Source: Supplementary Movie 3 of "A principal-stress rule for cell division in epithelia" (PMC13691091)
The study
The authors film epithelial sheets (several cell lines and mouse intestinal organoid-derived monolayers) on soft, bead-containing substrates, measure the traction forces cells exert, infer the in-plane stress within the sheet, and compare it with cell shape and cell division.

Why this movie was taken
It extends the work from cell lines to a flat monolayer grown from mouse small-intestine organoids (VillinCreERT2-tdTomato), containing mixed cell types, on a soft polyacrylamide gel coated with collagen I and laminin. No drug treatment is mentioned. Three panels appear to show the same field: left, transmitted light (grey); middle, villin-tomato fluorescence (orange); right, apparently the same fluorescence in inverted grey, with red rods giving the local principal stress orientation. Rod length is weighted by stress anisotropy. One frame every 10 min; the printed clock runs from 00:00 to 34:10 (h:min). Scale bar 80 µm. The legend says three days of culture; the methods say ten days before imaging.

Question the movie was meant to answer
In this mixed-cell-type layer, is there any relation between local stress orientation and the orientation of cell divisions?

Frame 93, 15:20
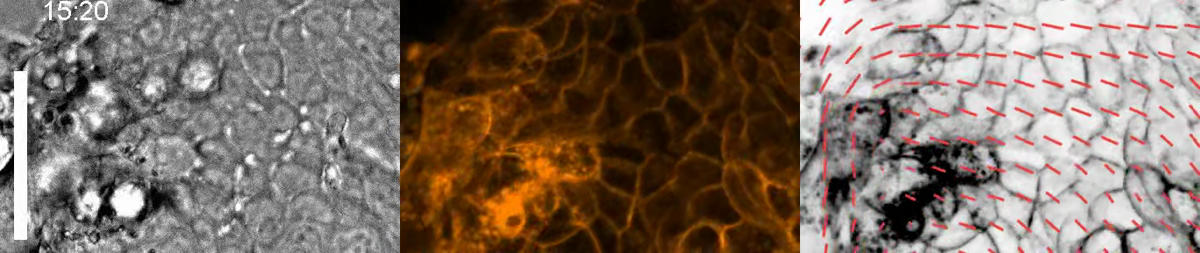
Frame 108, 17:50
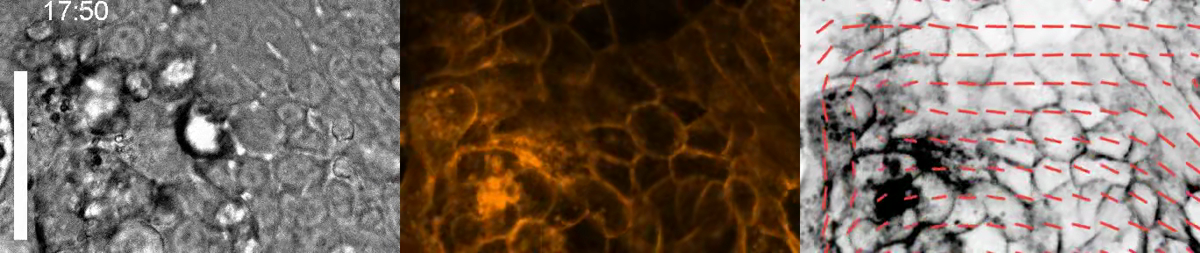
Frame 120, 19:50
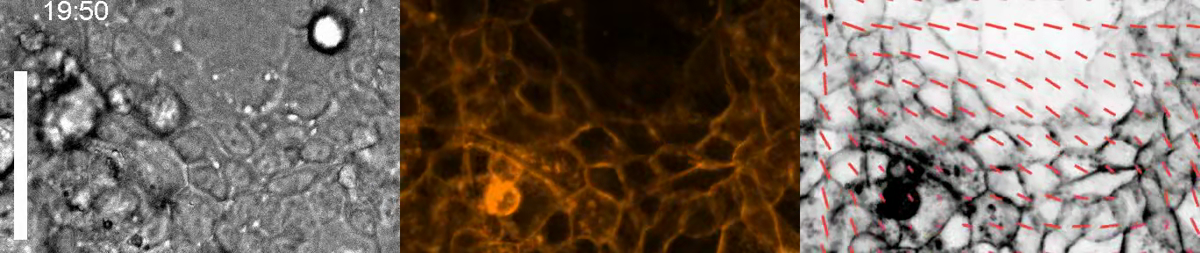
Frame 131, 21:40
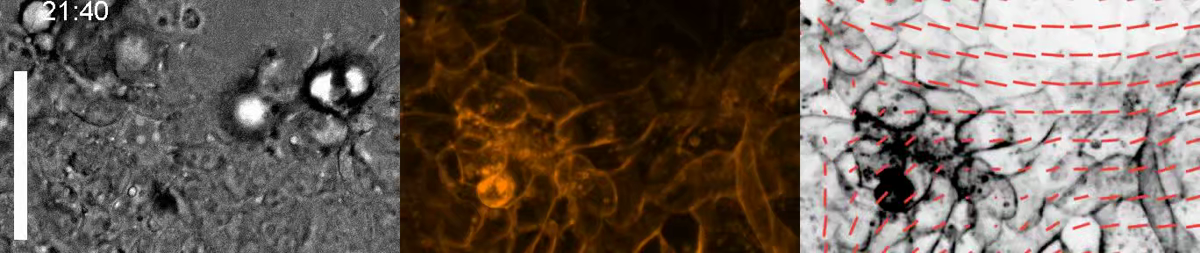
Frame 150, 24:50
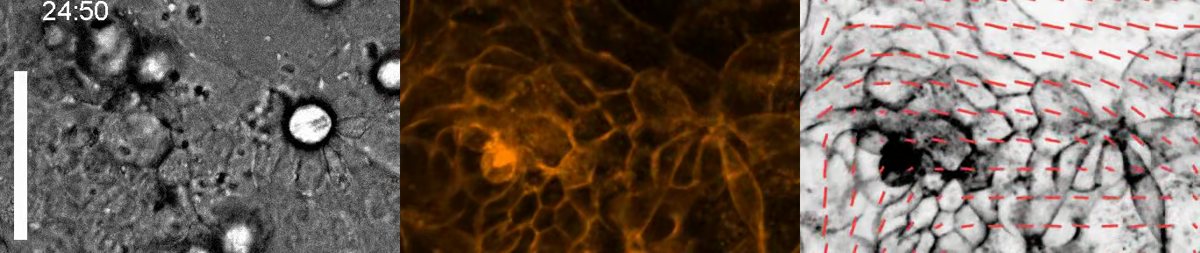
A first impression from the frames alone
A thin or bare patch seems to open for hours and refill, while carrying some of the longest stress rods. Seen: by about 18:30 villin-tomato outlines fade over much of the upper side, transmitted light becomes smooth and strongly outlined cells form a scalloped boundary (clear at 19:50). Outlines return gradually from about 24:50. Rods over the faint area stay long and side to side. Inference: a gap opened and resealed, or the cells became very thin or left focus. If the gel is bare, those rods do not report tissue stress and could distort the apparent global side-to-side order and nearby division angles.

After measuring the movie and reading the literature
Dim patch starts as flat cells, not hole
A pale area that appears for about ten hours in one gut-cell sheet shows nuclei inside it during its first hours, so it did not begin as a hole, and the stress marks over it are about as long as those drawn at the same places when they are not dim.

What cannot be tested comes first: without a nuclear marker, depth stack or traction map, cell cover after about frame 119 cannot be proved. This is one event in one field.

The upper part of the sheet does go dim. Dimming begins near frames 96 to 100 (about 16:00), earlier than first reported, peaks at frame 120 at about 1,100 um2, and is gone by frame 160. 

It did not begin as a hole. Nuclei with nucleoli sit inside the dim outline in 5 of 8 inspected frames (102 to 117), with a sixth faint. This meets the first reader's refuting test for the opening phase only. The movie also holds a bare-gel control: at frames 88 to 92 gel enters the top-left corner with villin of 1.5 to 1.8, while the patch median is 9 to 13 in 16 of 16 sampled frames. Lines like cell borders cross it at several times. Stray light from neighbours was not controlled.

The later phase is less certain. None of 12 later frames shows a clear nucleus, and texture inside the patch falls to the bare-gel level after frame 127. Part of this is optical, since the whole field changes brightness at frame 127, but the lower field keeps its texture, so the step does not explain it all. I favour very flat cells throughout at about 75 percent; a late gap is possible. Thinning and its cause are inferred.

The proposed link to stress is weak. The upper two rows hold the longest rods, but these were almost as long in the hours before and after. Side-to-side order was low at the start of the movie, had reached its peak value by frames 73 to 109, and so preceded the patch. At the same grid points, rods were longer when dim at 6 of 13, by about 1 percent on average; three points did gain 2.0 to 2.5 px, and dim rods exceeded late-movie rods by 1.6 px. An edge effect is suspected, but four other movies do not repeat it consistently. A related method has its largest errors near the optical edge.

One narrow caution remains: at one corner point, rods are drawn in 7 of 7 frames while gel is bare. The Methods passages read mention neither masking nor boundary handling. No division angles were measured here, so any effect on the paper's result is untested.

The paper passages read do not mention the patch; they note varied cell shapes and sizes. Main Fig. 1g-i was not available to view. Spread regions around crypt-like cores are known.

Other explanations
1. A true gap later on, after about frame 119 (about 15%): for, no nuclei in 12 of 12 later frames, gel-like texture, scalloped border; against, villin median well above bare gel and lines crossing. A gap from the start is contradicted by nuclei. 
2. Focus or exposure alone (about 8%): for, step at frame 127; against, dimming starts at 96-100 and peaks at 120, before it, while the lower field keeps its texture. It does contribute from 127 on. 
3. Bleaching: unlikely alone; the centre recovers from 10.8 at frame 120 to 29 at 156. 
4. Patch lengthens the rods: weak; 6 of 13 points longer, mean 1%, though three points gain 2.0-2.5 px and dim rods exceed late-movie rods by 1.6 px. 
5. Rods follow the edge of the analysed field: time-mean rods lie flat along the top row and upright in the left column, but not consistently elsewhere: top-row cos 2theta 0.22, 0.14, 0.03, -0.10 in Movies 4, 2, 6, 7; left column upright only in 4 and 2. Unproven; cropping unknown. 
6. Rods over true gel: at one grid point, (0,0), smoothed villin is 1.6-5.0 in 7 of 7 frames 87-93 and a rod is drawn each time, 17-23 px. Display is not masked there; whether the analysis was is unknown.

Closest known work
PMC6625996 (opened), nearest: mouse organoid monolayers with crypt-like cores, spread villus-like regions and shedding. Same: kind of sheet. Differs: no timed dimming of one area or stress map in the passages read. Left as new: only the timing and size of one dim area. 
PMC13469578 (opened): model of spontaneous holes, citing MDCK on soft gels. Same: the rival. Differs: real holes, whereas nuclei are seen here early. 
PMC3585344 (opened): stress-map errors largest near the optical edge, negligible beyond 20% of boundary length. Same: caution near edges. Differs: not BISM. 
PMC8248623 (opened): user selects the area for stress calculation; different pipeline.

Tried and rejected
Fixed-threshold tracking alone depends on brightness, so it was paired with bare gel and nuclei. Pooled villin versus rod length in the top two rows gives Spearman -0.36 (dimmer, longer), which runs against my reading; I treat it as mainly a slow time trend because within-point and same-row comparisons shrink it to about 1%. Edge-artefact test in four movies: inconsistent. No exact repeated frames: smallest frame difference 9.3 grey levels. Rod length encodes anisotropy weighting, not force. Not run: division angles in or near the patch, minimum villin inside it, masking of gel.

